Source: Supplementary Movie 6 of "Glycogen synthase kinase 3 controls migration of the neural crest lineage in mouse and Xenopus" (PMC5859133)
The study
The authors ask what GSK3 does in neural crest cells, using mouse and Xenopus embryos, cultured explants, gene deletion and drugs such as the GSK3 inhibitor BIO. For mouse explants, the cranial neural plate is dissected from e8.5 embryos (5–8 somites) and cultured on Matrigel-coated plates or slides, typically for 24 h, so that neural crest cells can come out of it.

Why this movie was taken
It is the control (no GSK3 inhibition, probably DMSO vehicle) for a companion movie of BIO-treated explants. It is a single brightfield view in grey levels, with no fluorescent marker. There are 49 frames; the frame interval, total duration and scale are not given for the file, and no clock or scale bar is visible in the frames supplied. The caption and file order agree on the movie's identity, but the supplement and the figure legend disagree on which figure panel matches the control.

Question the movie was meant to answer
What protrusions do control neural crest cells make at their edges, how do these change over time, and how do the cells move?

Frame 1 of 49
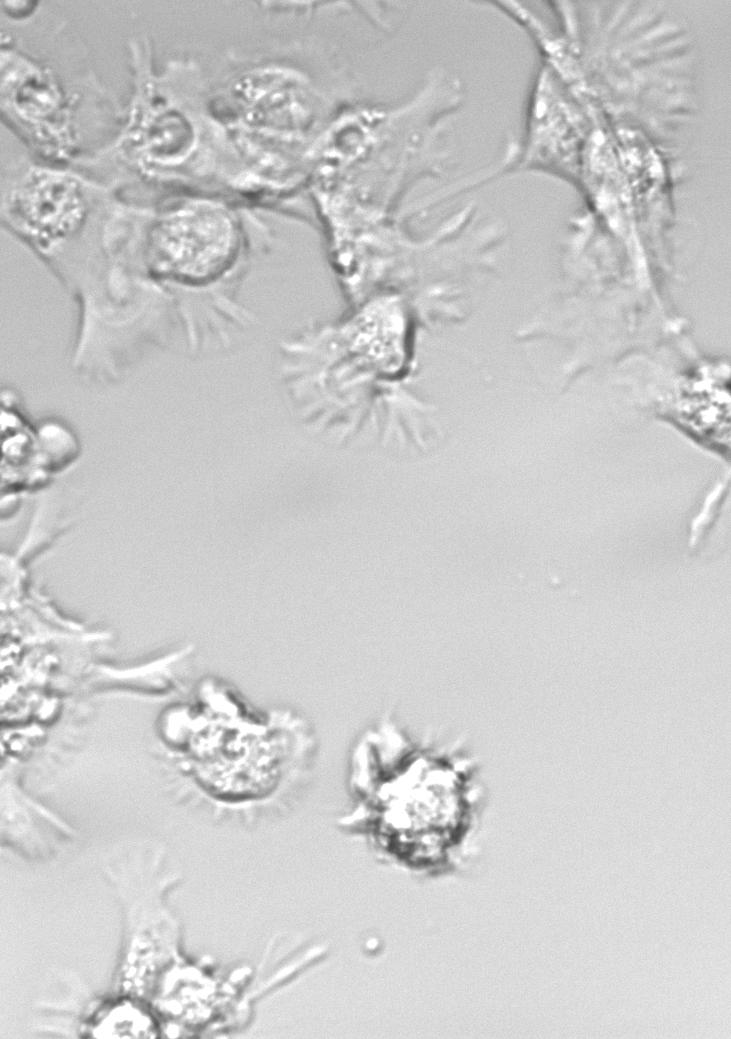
These are probably cranial neural crest cells that have left a mouse neural plate explant and spread on Matrigel; without a marker, their appearance alone cannot prove that identity. In migrating crest cells generally, Rac- and Arp2/3-driven branched actin pushes out flat lamellipodia, bundled actin stiffens ribs and filopodia, integrins grip the matrix, and myosin pulls the rear along. GSK3 is known from other work to act on microtubules, adhesions and Rac signalling, so this untreated behaviour is the reference for what its inhibition alters.

At the start, the cells are in mixed states. Those in the upper groups are well spread and joined by thin cytoplasmic bridges or overlaps, and they extend broad fans into cell-free substrate. Radial ribs run through these fans and end in a scalloped edge, suggesting actin bundles embedded in a thin lamellipodium. One cell at the tip of a chain carries fans around much of its free side, so its direction is not yet obvious. Other cells send out narrow, stiff-looking processes. Lower down, two isolated cells are thick and rounded, fringed by short spikes, one with bleb-like bulges; they may be poorly attached, rounding for division or dying. A single frame cannot tell advancing protrusions from retracting ones.

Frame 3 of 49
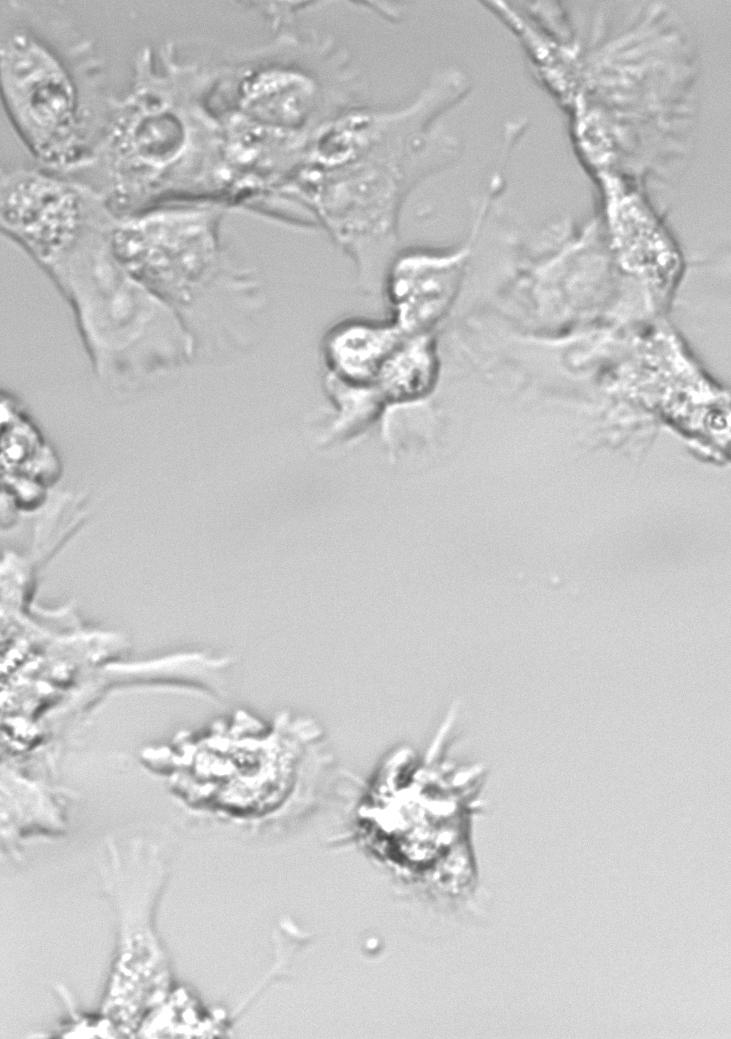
The chain's tip cell and its neighbours probably lose their hold on the matrix and contract: between the last two frames their broad fans collapse, the bridge to the upper group parts, and three thick, rounded bodies remain with two small lamellae on the free side. This abrupt change suggests that RhoA-driven myosin tension overcame adhesion, although with no marker, division of one cell is also possible. The long process that had spanned to the right-hand chain came free there one frame earlier; it persists as a thin, beaded tether on the uppermost body, like a retraction fibre.

Loss here is matched by growth elsewhere. The right-hand chain's cells keep lamellae over the gap, and its lowest cell swaps its narrow process for a new ribbed fan on another side. A rounded cell in the upper left group flattens. The lower spiky cell starts a thin lamella, and its neighbour remodels its blebs, so both remain active.

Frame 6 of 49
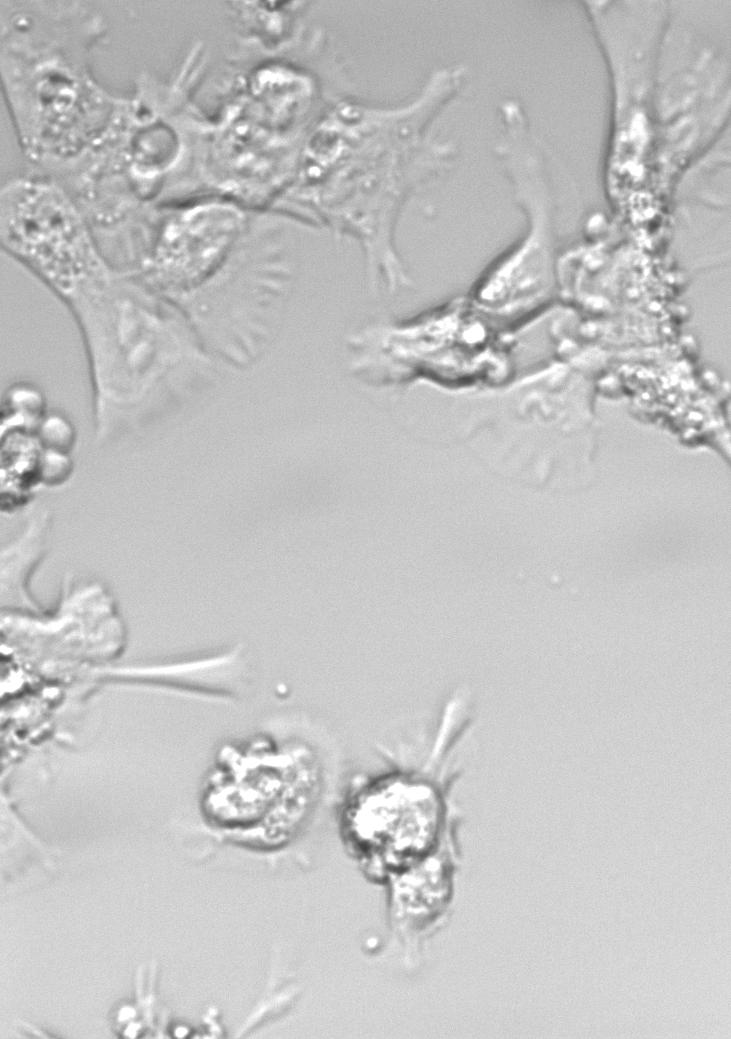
The collapsed tip cells recover within three frames, so their rounding was a reversible contraction rather than death. The uppermost body refills its thin tether into a broad process, so that strand was a retained attachment and not just a passive retraction fibre. Its partners first extend a fan into the gap, and the fan then folds.

The right-hand chain contracts as they re-spread. Its upper lamella draws in, and its cells become studded with round blebs, probably where myosin-driven pressure lifts membrane off the cortex, while a thin, ribbed lamella, probably the chain's, widens into the gap. The two groups touch and become joined by strands, and the tip cells' new fan points away from the chain. That fits contact inhibition of locomotion, known in neural crest, but one encounter cannot prove it.

Elsewhere, the upper-left fan widens, the lower left isolated cell keeps blebbing without spreading, and the lowest cell withdraws its long process. Edges clearly switch between adhesion and contraction independently.

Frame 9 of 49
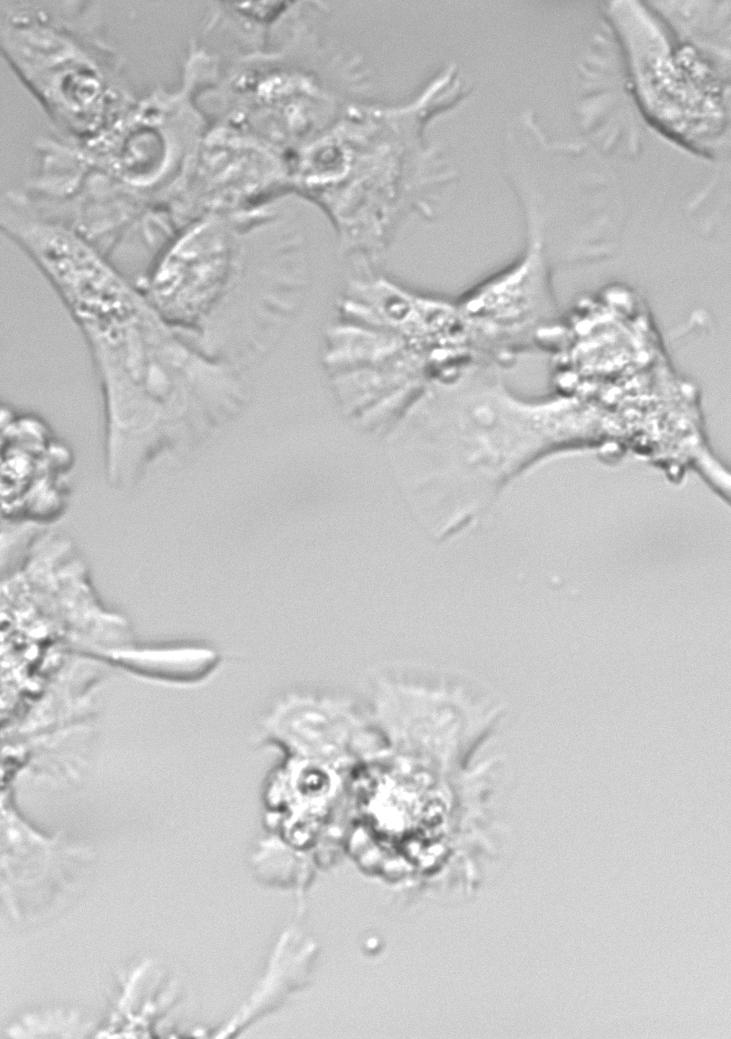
The right-hand chain snaps under its own tension. Between frames 6 and 7 its stretched link parts; the upper cell recoils into a smooth, blunt end, while the lower body shortens into a thick, blebbing mass still anchored by a strand and its gap-facing lamella. Myosin contraction probably outpulled adhesion. The freed upper cell then grows a ribbed fan along its side by frame 9, so release is followed by renewed, probably Arp2/3-driven, protrusion.

The tip cells flatten and fan outward, and now also touch the upper-left group. Their uppermost member appears to spread a very thin lamella into the space the chain vacated, so contact inhibition alone does not explain their directions.

Below, the blebbing isolated cell meets its neighbour and finally spreads; both extend lamellae side by side rather than separating. This shows blebbing can coexist with, and precede, lamellipodia. At the lower left, a flared process loses its splayed tip and thickens into a club, probably after detaching.

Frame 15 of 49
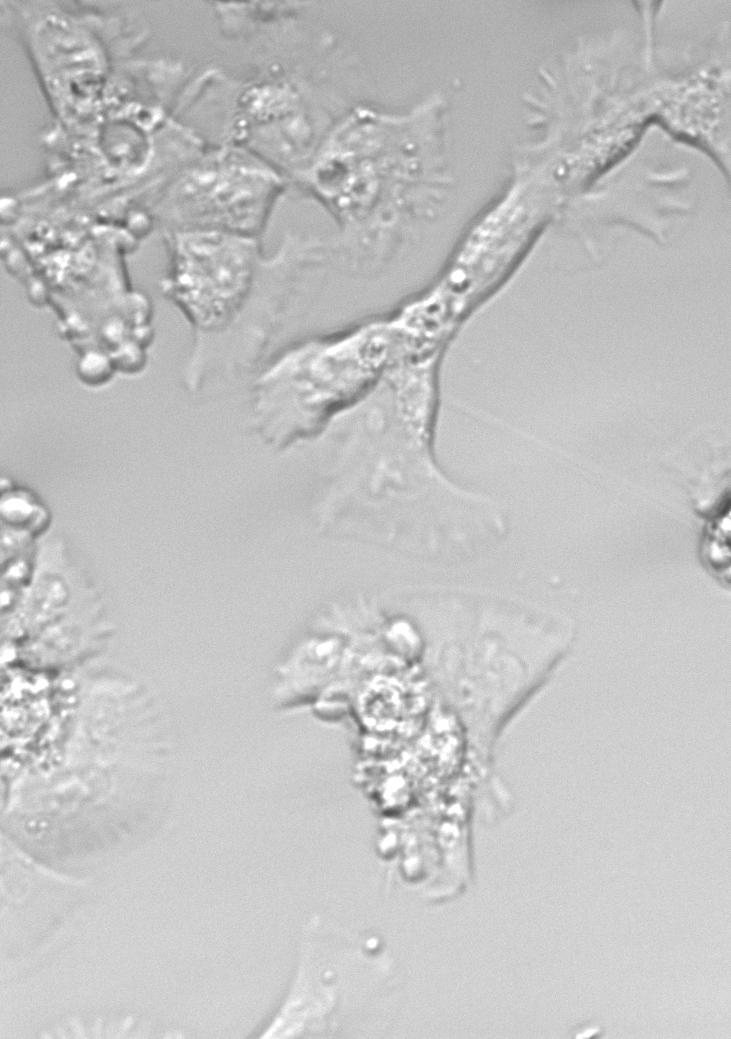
The blebbing chain body recoils between frames 11 and 12 and leaves one of its own cells behind with the tip cells. The gap-facing lamella had been necked to the chain, and its folded, M-shaped internal structure looks the same before and after the break, so the granular body and lamella that emerge are probably a former chain cell, now the lower tip cell. Myosin tension probably outpulled its bond to the chain, leaving one straight, taut thread that still joins them at frame 15.

Once released, the lower tip cell spreads its fan further into open substrate. The uppermost one elongates the other way, meets the freed upper cell's lamella and lines up with it by frame 14. The cells thus exchange one neighbour for another: chains here are temporary, and contact can lead to joining as well as separation.

In the upper-left group, the broad fan collapses by frame 11, its narrow tail pulls in by frame 14, and blebs crowd the retracted end. At the left, the club disappears before a wide, ribbed lamella grows. The isolated pair remain together, blebbing on one side while their shared front enlarges, which suggests locally separate control of contraction and protrusion.

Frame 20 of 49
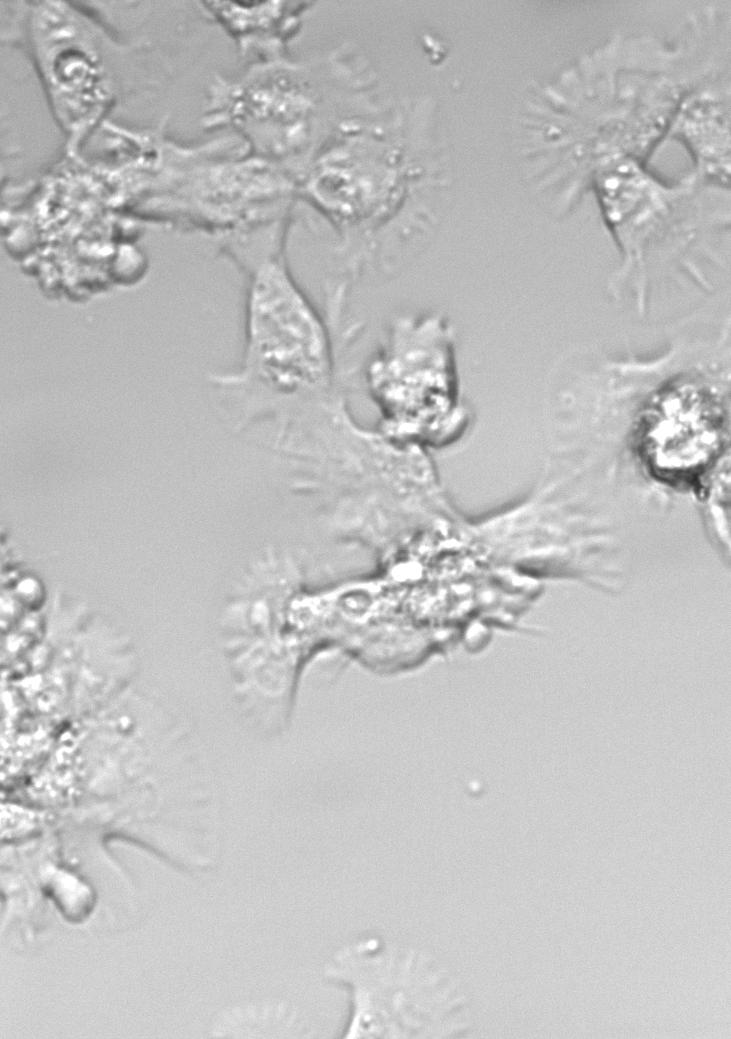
The isolated pair turns its front-rear polarity into real movement: its blebbing end narrows to a tail by frame 17 and pulls in by frame 18, carrying the bodies toward the lower tip cell. Myosin contraction at that rear probably coupled with lamellar adhesion ahead. The shared front crumples as the groups meet, while side fans persist or form; by frame 20 a ribbed fan at the junction points toward the detached right-hand cell, itself re-extending a lamella. Such redirection fits contact inhibition, yet the groups stay together. The taut thread is gone by frame 18.

Above, the left tip cell collapses into a blebbing body with a thick, swinging process. Its link to the elongated cell breaks between frames 18 and 19; that cell recoils toward its upper neighbour, then fans out. The lineup was therefore brief. From the upper-left group, one cell stretches into the vacated gap behind a leading lamella, trailing a narrow tether, and reaches the lower tip cell's lamella, so neighbours are exchanged again.

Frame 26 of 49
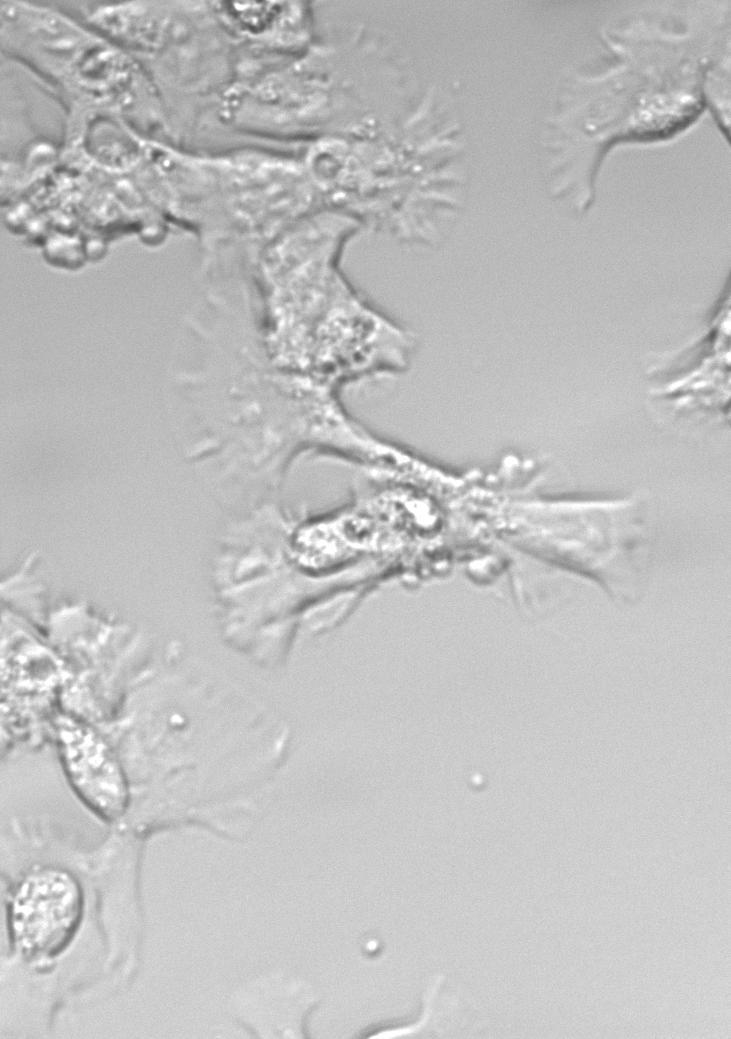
The cells rebuild adhesion at some edges while others contract. The compact, blebbing tip cell spreads a rounded, ribbed fan within two frames, then pulls it in by frame 26 while pressed against the cell from the upper-left group. A broad lamella persists on that neighbour's opposite side; a sharp border separates it from the neighbour's body, so it is probably the lower tip cell's, extended beneath or beside it. A gap opens behind this lamella as the link to the lower pair tightens into a taut strand.

At the right, the two facing fans nearly meet at frame 20. The rounded cell's fan then narrows to stiff spikes by frame 24 as its body withdraws. A cell from above has joined it, stretching its old attachment to a thread that is gone by frame 26. Contact inhibition could explain the withdrawal, but so could this partner's pull. The pair's fan persists between two straight edges yet barely advances, so protrusion alone is not migration; the edges probably carry contractile actin anchored at adhesions.

At the lower left, the blebbing mass flattens into distinct cells behind an enlarging lamella.

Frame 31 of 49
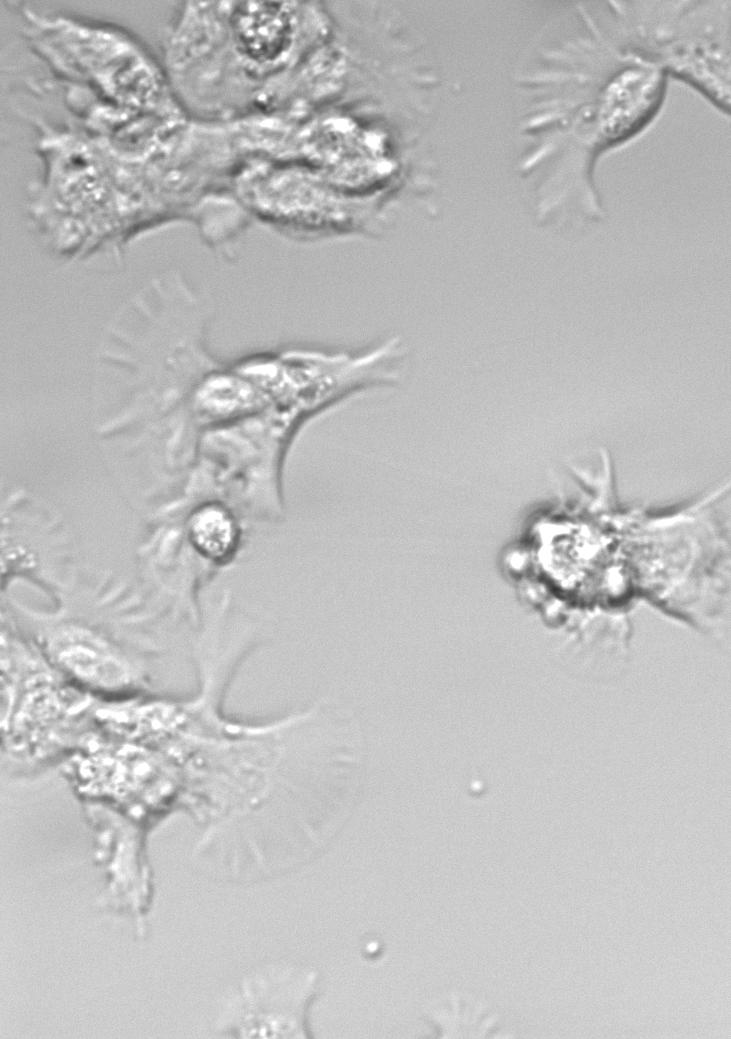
The lower pair now moves because its rear gives way. Its right-hand fan crept forward while the bodies stayed tethered. A stiff process pushed out beside the rear fan by frame 28 collapses to a bleb by frame 29, when blebs crowd the body, consistent with rising myosin-driven pressure. Between frames 29 and 30 the strand to the cells above parts and the pair tears apart. The main body jumps toward its fan, joined briefly by a faint thread to a small rounded body that keeps the old rear lamella. That remnant may be the second cell or a torn-off fragment. Rear adhesion, rather than lack of protrusion, was therefore probably limiting migration.

Above, the cell that had stretched from the upper-left group draws its granular body back by frames 28–29, and its last link parts after frame 30. The freed middle cell keeps a broad lamella on one side and tapers on the other; an oval body beside a vesicle-filled one suggests that it may be two overlapping cells. In the upper-left group, the blebbing edge smooths and respreads, so blebbing is again reversible. At the lower left, an oval cell joins its neighbours, trailing a tail, as their lamella fans outward.

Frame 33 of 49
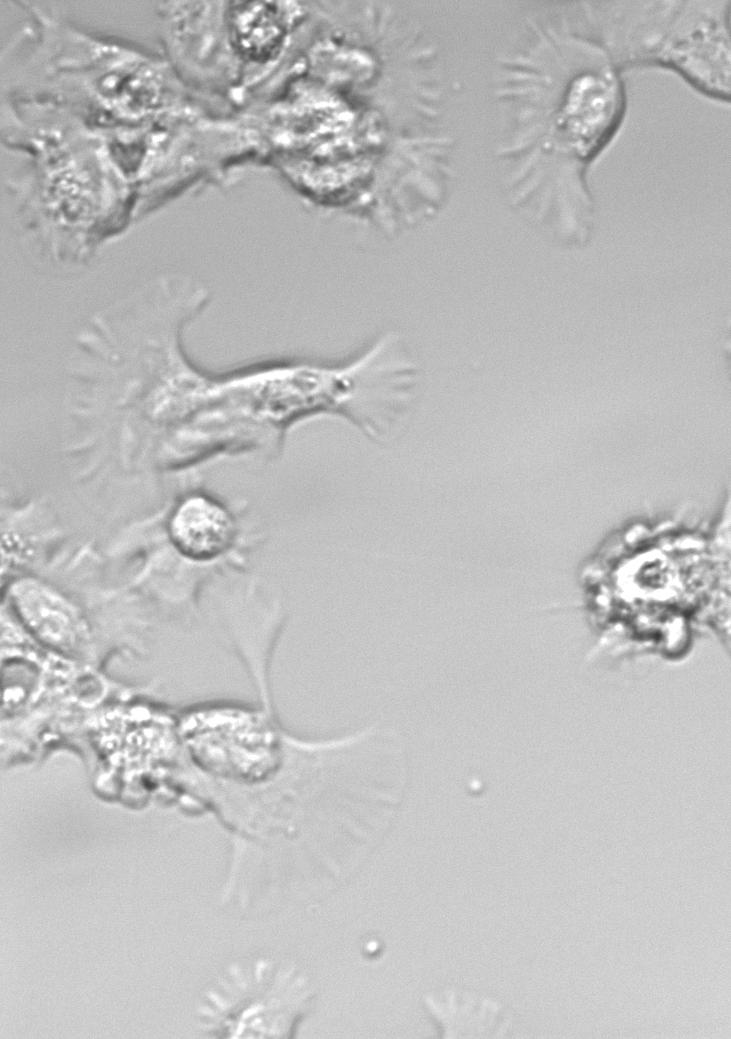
Cells now couple rear release to forward movement while some stay pulled two ways. At the lower left, the group's tail pulls in by frame 32 and leaves a row of blebs at that edge, as the fan opposite widens. By frame 33 an oval body sits at the fan's base, so cell contents follow the lamella, probably drawn by myosin tension as the rear lets go.

The main body of the torn pair, now the right-hand cell, continues toward its fan side while still blebbing, leaving thin retraction fibres behind; its rear need not respread for it to move.

The middle cell pulls away from the small rounded remnant. Its tapered, vesicle-filled end opens into a ribbed fan opposite the older lamella, with straight, probably contractile, flanks between. One bipolar cell could do this, but so could two overlapping cells with one front each. The remnant keeps its own thin lamella and spikes, which favours a living second cell, although fragments can also protrude.

In the upper-left group, the link between lobes narrows as a new fan opens on the outer corner.

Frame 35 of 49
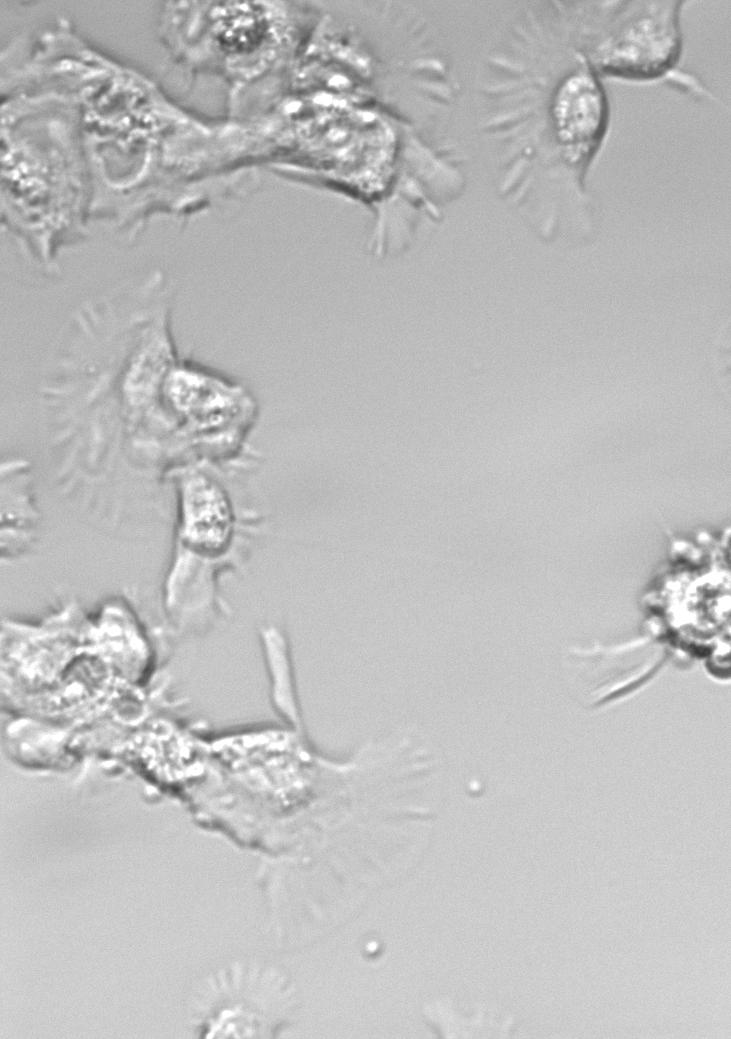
The middle cell resolves its two-way pull. The fan on its vesicle-filled end narrows to straight ribs by frame 34 and is gone by frame 35, and that body has drawn in until it overlaps a paler one at the base of the older, broad lamella. The newer end probably lost adhesion, so myosin tension drew it in; two distinct bodies make two overlapping cells likelier than one. The small rounded body grows a point toward them, then elongates against them with a flat process behind. This reshaping and renewed contact make a living cell much likelier than a fragment.

At the lower left, the lamellae facing that small cell collapse abruptly between frames 34 and 35, leaving thick bodies and an open gap; contact inhibition or tension could explain it. The same group's leading fan still advances, and the oval body follows, while its upper side fan folds to a stiff strip. Contraction therefore stays local.

The right-hand cell keeps moving, but a narrow, ribbed process on its rear side reaches further out by frame 35 while the body withdraws, so it is actively protruding rather than a passively stretched attachment.

